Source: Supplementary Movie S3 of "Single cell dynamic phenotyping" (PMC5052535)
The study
The authors film cultured human cancer cells (PC3, HeLa, Panc-1) on a high-content plate imager, track single cells with several software packages, and develop a way to check the quality of each track.

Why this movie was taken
It is one of the movies made so that a biologist could judge tracking by eye; companion movies show Harmony and Imaris tracking. PC3 cells, live, no drug mentioned, in a 96-well plate, 20x 0.45 NA objective. Grey is DRAQ5, a far-red stain of nuclei; cell bodies are not separately labelled. Red lines are the nuclear outlines drawn by CellProfiler, not a fluorescent signal. One panel, one field. The first frame carries red cell ID numbers in place of outlines and looks dimmer than the last frame. Images were taken every 1 min for 30 min; the motility analysis used minutes 6 to 30 (25 time points), which probably correspond to the 25 frames after the ID frame, but this is not stated. No clock or scale bar.

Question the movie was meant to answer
For each nucleus, does the software outline follow it correctly from frame to frame, and how do its position, area and shape change?

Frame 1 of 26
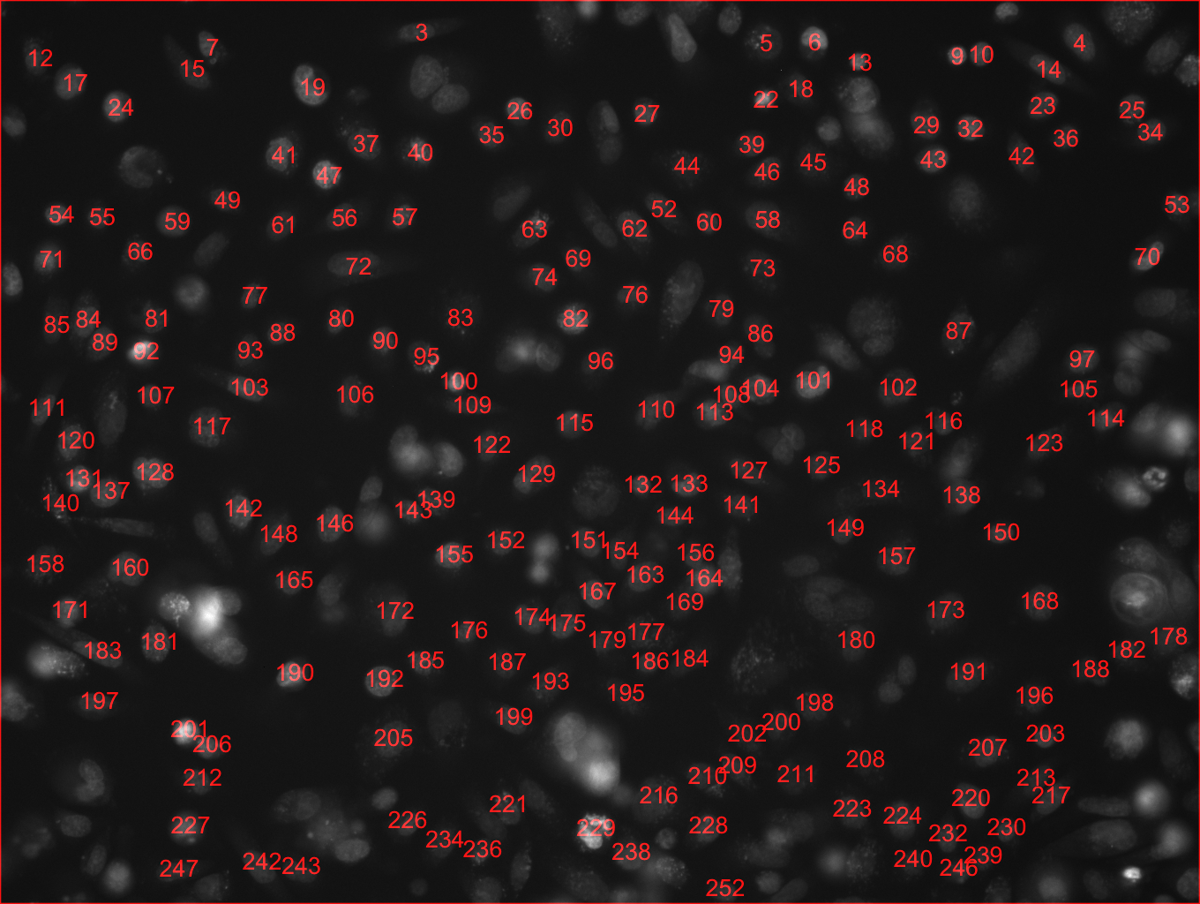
These are PC3 cells, an aneuploid line from a bone metastasis of human prostate cancer, attached to the floor of a well and seen only through their nuclei. DRAQ5 binds DNA, so its signal reflects DNA amount and compaction. In crawling cells generally, actin protrusion and adhesion turnover advance the body, while actomyosin and microtubules, coupled to the nuclear envelope, move the nucleus. Nuclear position therefore stands in for cell migration, with some independent shifting and rotation, and nuclear area and shape reflect spreading, squeezing and the cell cycle. The experiment asks whether software can follow these changes minute by minute; thirty minutes should capture short displacements but only a small part of a cell cycle.

The population is now crowded and heterogeneous. Most nuclei are dim, smooth ovals, consistent with interphase; some are elongated, probably in stretched cells, and some are unusually large, as expected from variable ploidy. A few small, intense or clumped nuclei could be mitotic or dying, which one still cannot separate. Bright, blurred clusters probably contain rounded or stacked cells above the focal plane. Many of these, and other large nuclei, carry no ID, so the numbered cells may underrepresent them. Movement cannot yet be judged.

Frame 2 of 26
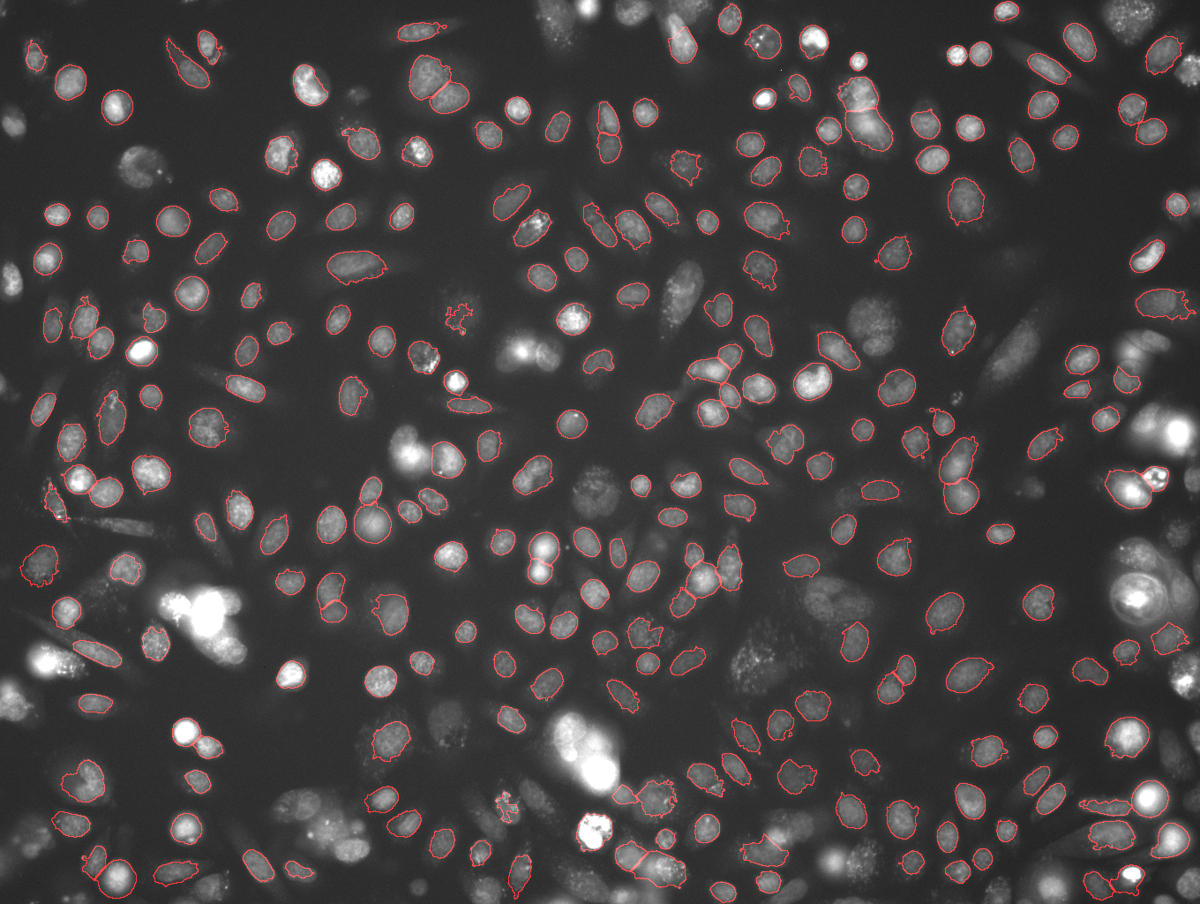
No cell has had time to move yet: this image shows the same time point as the numbered one, with brighter display, down to the grain of the background. The still positions therefore say nothing about crawling speed, and the brightening does not mean more DNA or chromatin compaction.

Chromatin texture is now readable. Most nuclei have mottled, smooth-edged interiors typical of interphase, while a few small round ones are uniformly intense, which fits rounded or pyknotic cells but does not settle which. Faint, granular signal surrounds some nuclei and tapers along spindle-shaped cells, probably weak cytoplasmic DRAQ5. Where that haze meets the nuclear rim, outlines turn ragged, so those spikes are probably not blebs of the nuclear envelope. Touching nuclei are split into pairs, though without a membrane marker they could be neighbours, daughters or one binucleate cell.

About 250 nuclei are outlined, matching the highest ID, so many cells without a printed number are nevertheless segmented; the brightest stacked clusters and several large, pale nuclei remain largely excluded.

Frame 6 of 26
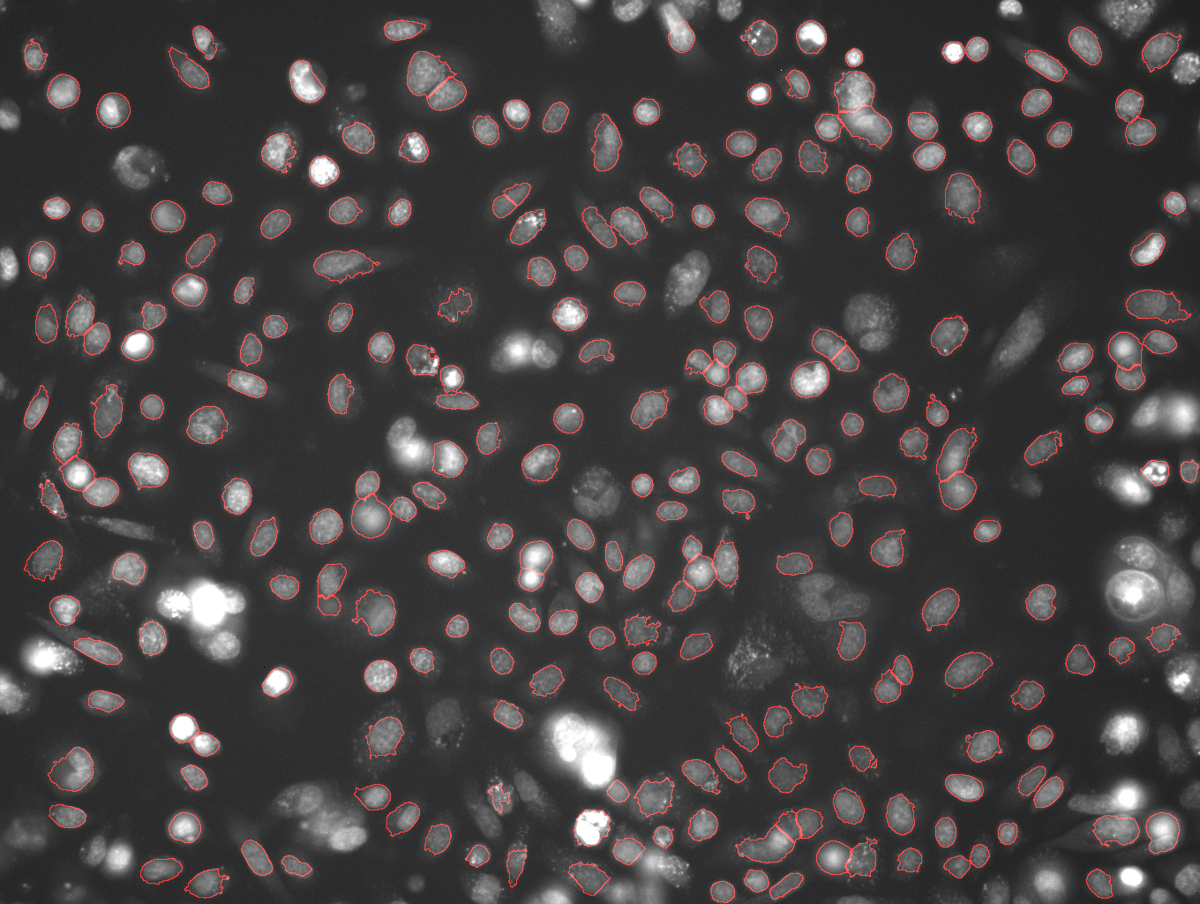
Over about four minutes the PC3 cells crawl slowly and at very different rates. With the field's slight drift removed, the typical nucleus moves about an eighth of its diameter, and a quarter of them move more than twice that, each on its own bearing. Near the lower right edge, one oval nucleus advances and turns its long axis steadily from frame to frame; above it, a bean-shaped nucleus gradually becomes compact and roughly triangular as it moves. A stretched nucleus in the upper middle also shortens and shifts. Such gradual change suggests cytoskeletal forces repositioning and deforming the nucleus, though tilting could contribute. A bright, blurred, rounded cell near the lower right edge slips about two thirds of its diameter, probably because it is weakly attached. Whether flat cell bodies advanced as far as their nuclei is not visible.

Apparent divisions and fusions are segmentation changes: one touching pair becomes a single outline and some single outlines are split, yet their chromatin looks unchanged. Several bright nuclei lose outlines without disappearing, so these cells have not died or left. The small nucleus with several intense clumps near the right edge keeps its fragmented look, favouring apoptosis over mitosis, but not proving it.

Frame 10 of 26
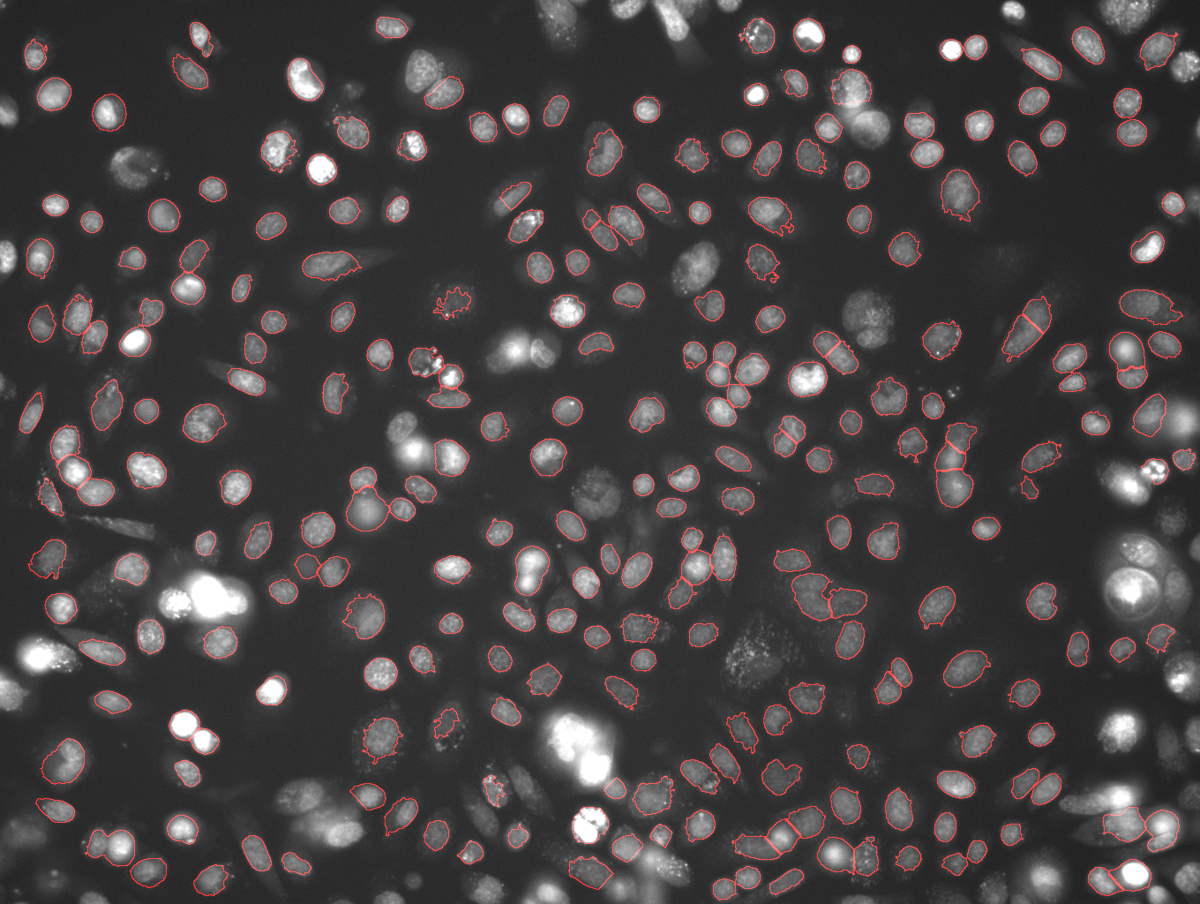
Most PC3 cells creep on slowly, but one small, pale body moves in a way crawling does not readily explain. It starts below an oval nucleus in the left centre, briefly shares its outline, then swings to its other side, covering about its own diameter within a minute before slowing. The oval nucleus itself advances only about a quarter of its length over these four minutes and rounds slightly, so the body is probably a loosely attached cell, or a fragment of a dying one, carried by fluid or by contact with its crawling neighbour. Active movement is less likely at that speed.

Adherent cells move more gradually. Upper right of centre, a teardrop-shaped nucleus draws in its narrow end, becomes round and then speeds up, covering nearly half its length against the field's slight drift; rear retraction followed by forward movement is a plausible cause. A spindle-shaped cell in the upper left advances steadily with a tapered cytoplasmic tail behind its nucleus, as crawling cells commonly do. The stretched nucleus in the upper middle shortens further into a bean, consistent with continuing cytoskeletal remodelling.

The spindle-shaped cell toward the right gains a divided outline without visible chromosome separation, so no mitosis is shown. The clumped nucleus near the right edge is unchanged, as expected if it is apoptotic.

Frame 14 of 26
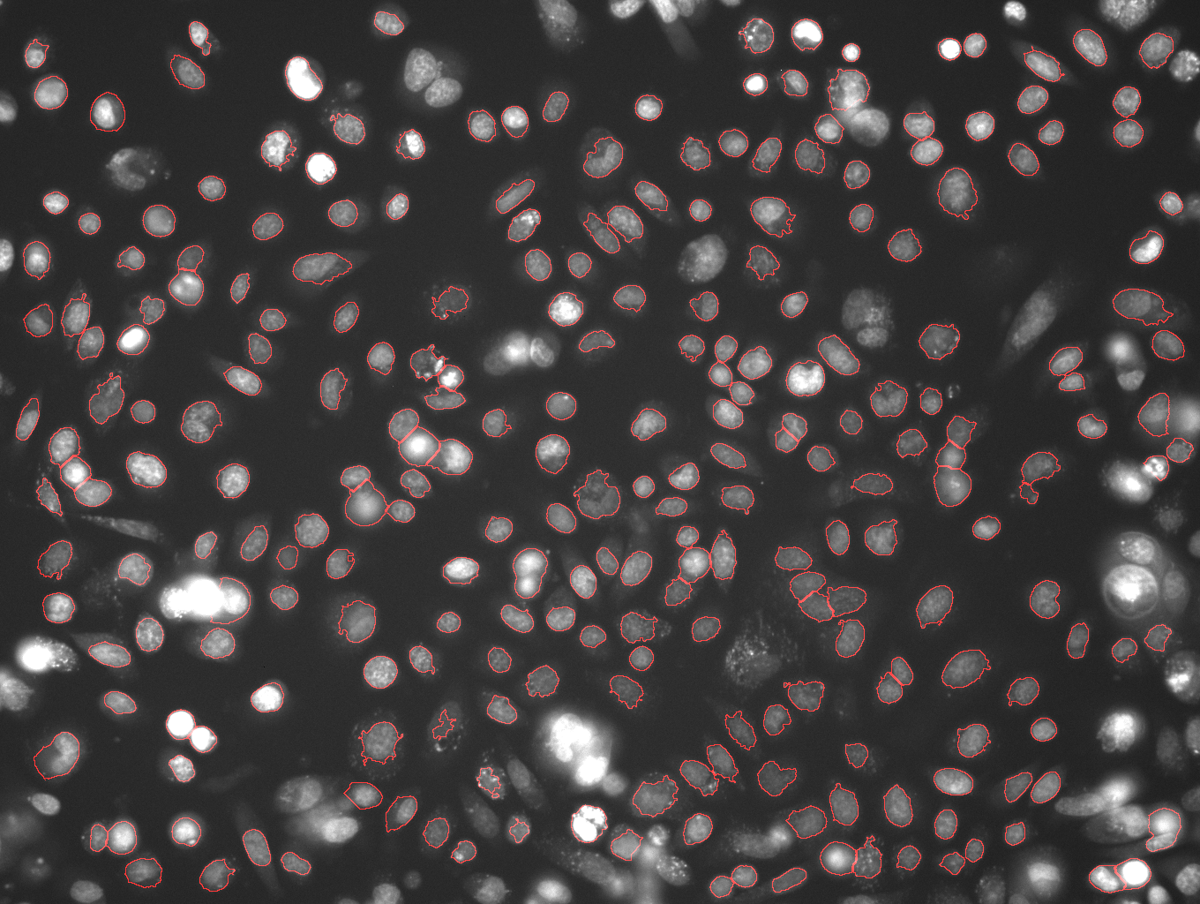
One PC3 cell is now running. The nucleus upper right of centre that had rounded up advances by about its whole length in four minutes, by up to a third of it in a single minute, and becomes about 15% smaller in outline. Its path is smooth and its neighbours barely shift, or go other ways; the typical nucleus moves only a tenth of its diameter. That fits active migration, probably driven by actomyosin, better than bulk flow, although a single loosely held cell being pulled is not excluded.

The small pale body separates from the oval nucleus, makes a step of roughly half its diameter in a minute, then nearly stops. It stays round and dim, so weak attachment with brief release and re-tethering is plausible, though slow crawling is not excluded.

At lower left, the small nucleus beside the bright pair gains about a third in DRAQ5 signal without shrinking while it edges along. Compaction alone would concentrate the signal into a smaller area, so it probably binds more dye or thickens as the cell rounds. Beside it, the brightest cluster rearranges, with a second rounded body emerging on one flank.

The spindle-shaped cell loses its divided outline and another split nucleus regains a single one; both still look like one interphase nucleus, weakening any case for division. The bright cluster left of centre also gains and loses outlines without its cells leaving. The clumped nucleus near the right edge remains unresolved.

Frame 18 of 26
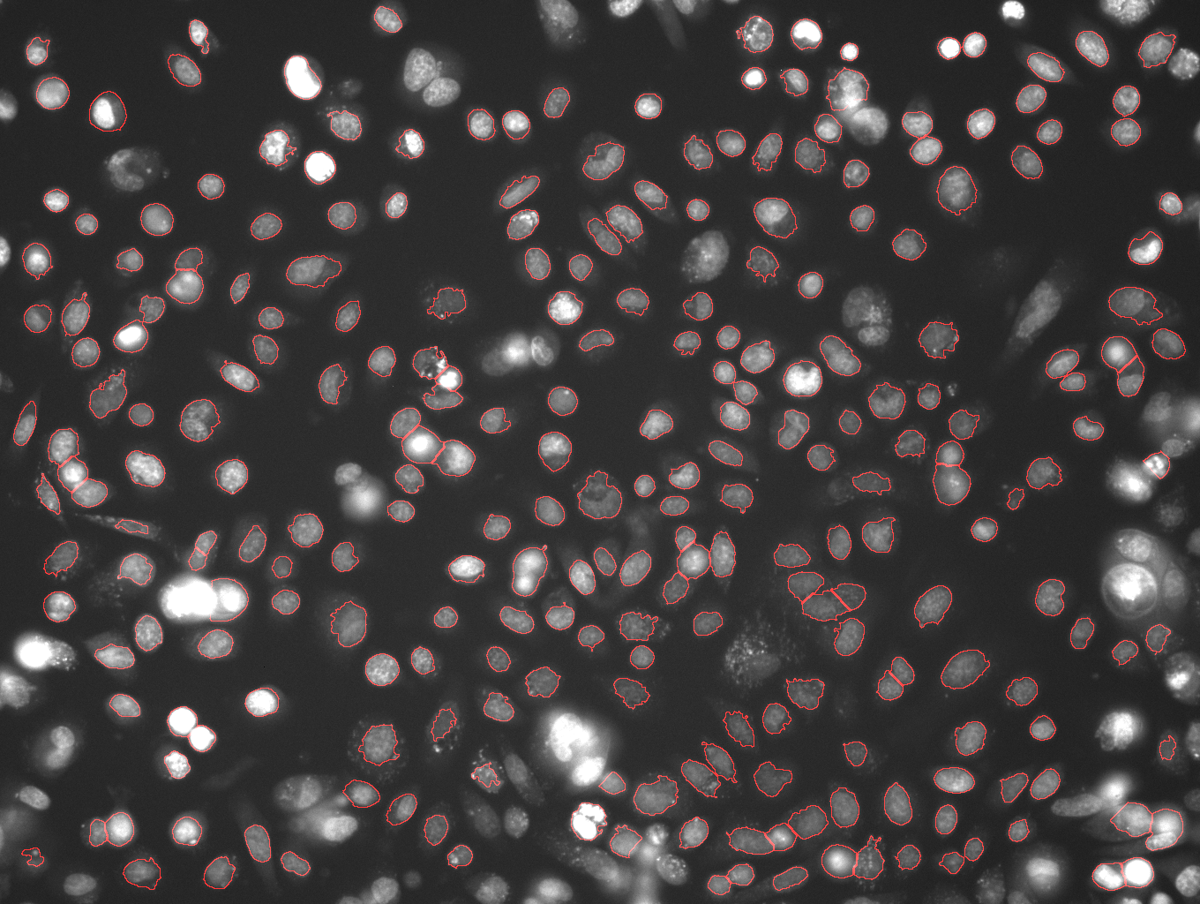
The running PC3 cell upper right of centre covers almost another nuclear length on the same smooth course, then slows in the last minute as its nucleus becomes rounder. If the nucleus is about 12–15 µm long, that is roughly 3 µm per minute; in another study the fastest PC3 cells in a tracked field had median speeds near 24 nm per second, about 1.4 µm per minute (PMC8718804). The run continues from the previous minutes, so sustained directed migration is more likely than a brief release, but nuclear staining alone cannot tell amoeboid crawling from a weakly attached cell being pulled.

Farther right, a small pale body that shared an edge with a larger nucleus now lies clear of it, as the larger nucleus moves away. A faint, blurred patch already lay at this spot before the nucleus arrived, and neither shows condensed chromosomes, so this is more likely a separate small cell or fragment than a daughter nucleus.

In the upper left, a rounded nucleus brightens by about a quarter, mainly in the dense part on one side. Many nuclei near that edge of the field are also gaining DRAQ5 signal while the background falls, so progressive dye uptake probably contributes; chromatin compaction, tilting or rising through focus could too.

The blurred cluster left of centre loses its outlines with its cells still present, and the new divided outline above the brightest cluster seems to include pale haze, so it is not evidence of division.

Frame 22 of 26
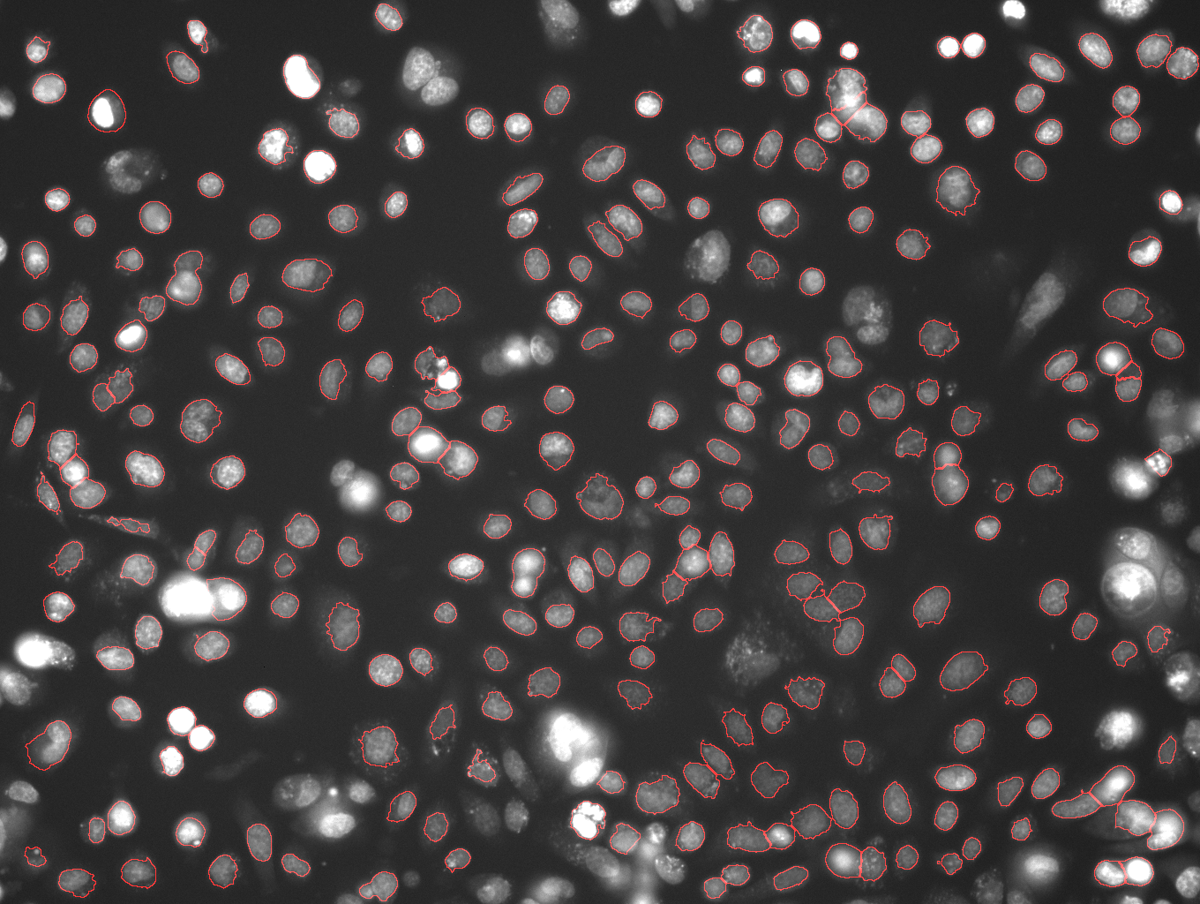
The running PC3 cell upper right of centre has stopped, its nucleus now round and moving no more than its neighbours. Stopping after a long, smooth run fits a migration bout that ended, with the nucleus relaxing as traction fell, though loss of attachment could also round it.

The population is slowing too. The typical nucleus now moves about a thirteenth of its diameter in four minutes, and nuclei along the upper edge move least. There many nuclei keep gaining DRAQ5 signal, and strongly bright nuclei across the field increase from about 21 to 28. More dye uptake, rounding or early death could produce this, and focus may contribute.

Right of centre, the small pale body that had cleared its larger neighbour moves away by roughly half its length and rounds up, which suits a loosely attached small cell or fragment.

In the pale cluster at lower left, diffuse haze sharpens into a tiny intense point within about two minutes and stays. This is probably a compact DNA fragment entering focus, perhaps from a dying cell, though local condensation is possible. The adjacent nucleus becomes more compact and loses its outline without leaving. A large, pale, kidney-shaped nucleus nearby regains an outline that takes in surrounding haze, so its measured area would exceed its nuclear area. At far left, another nucleus is split without visible chromosome separation.

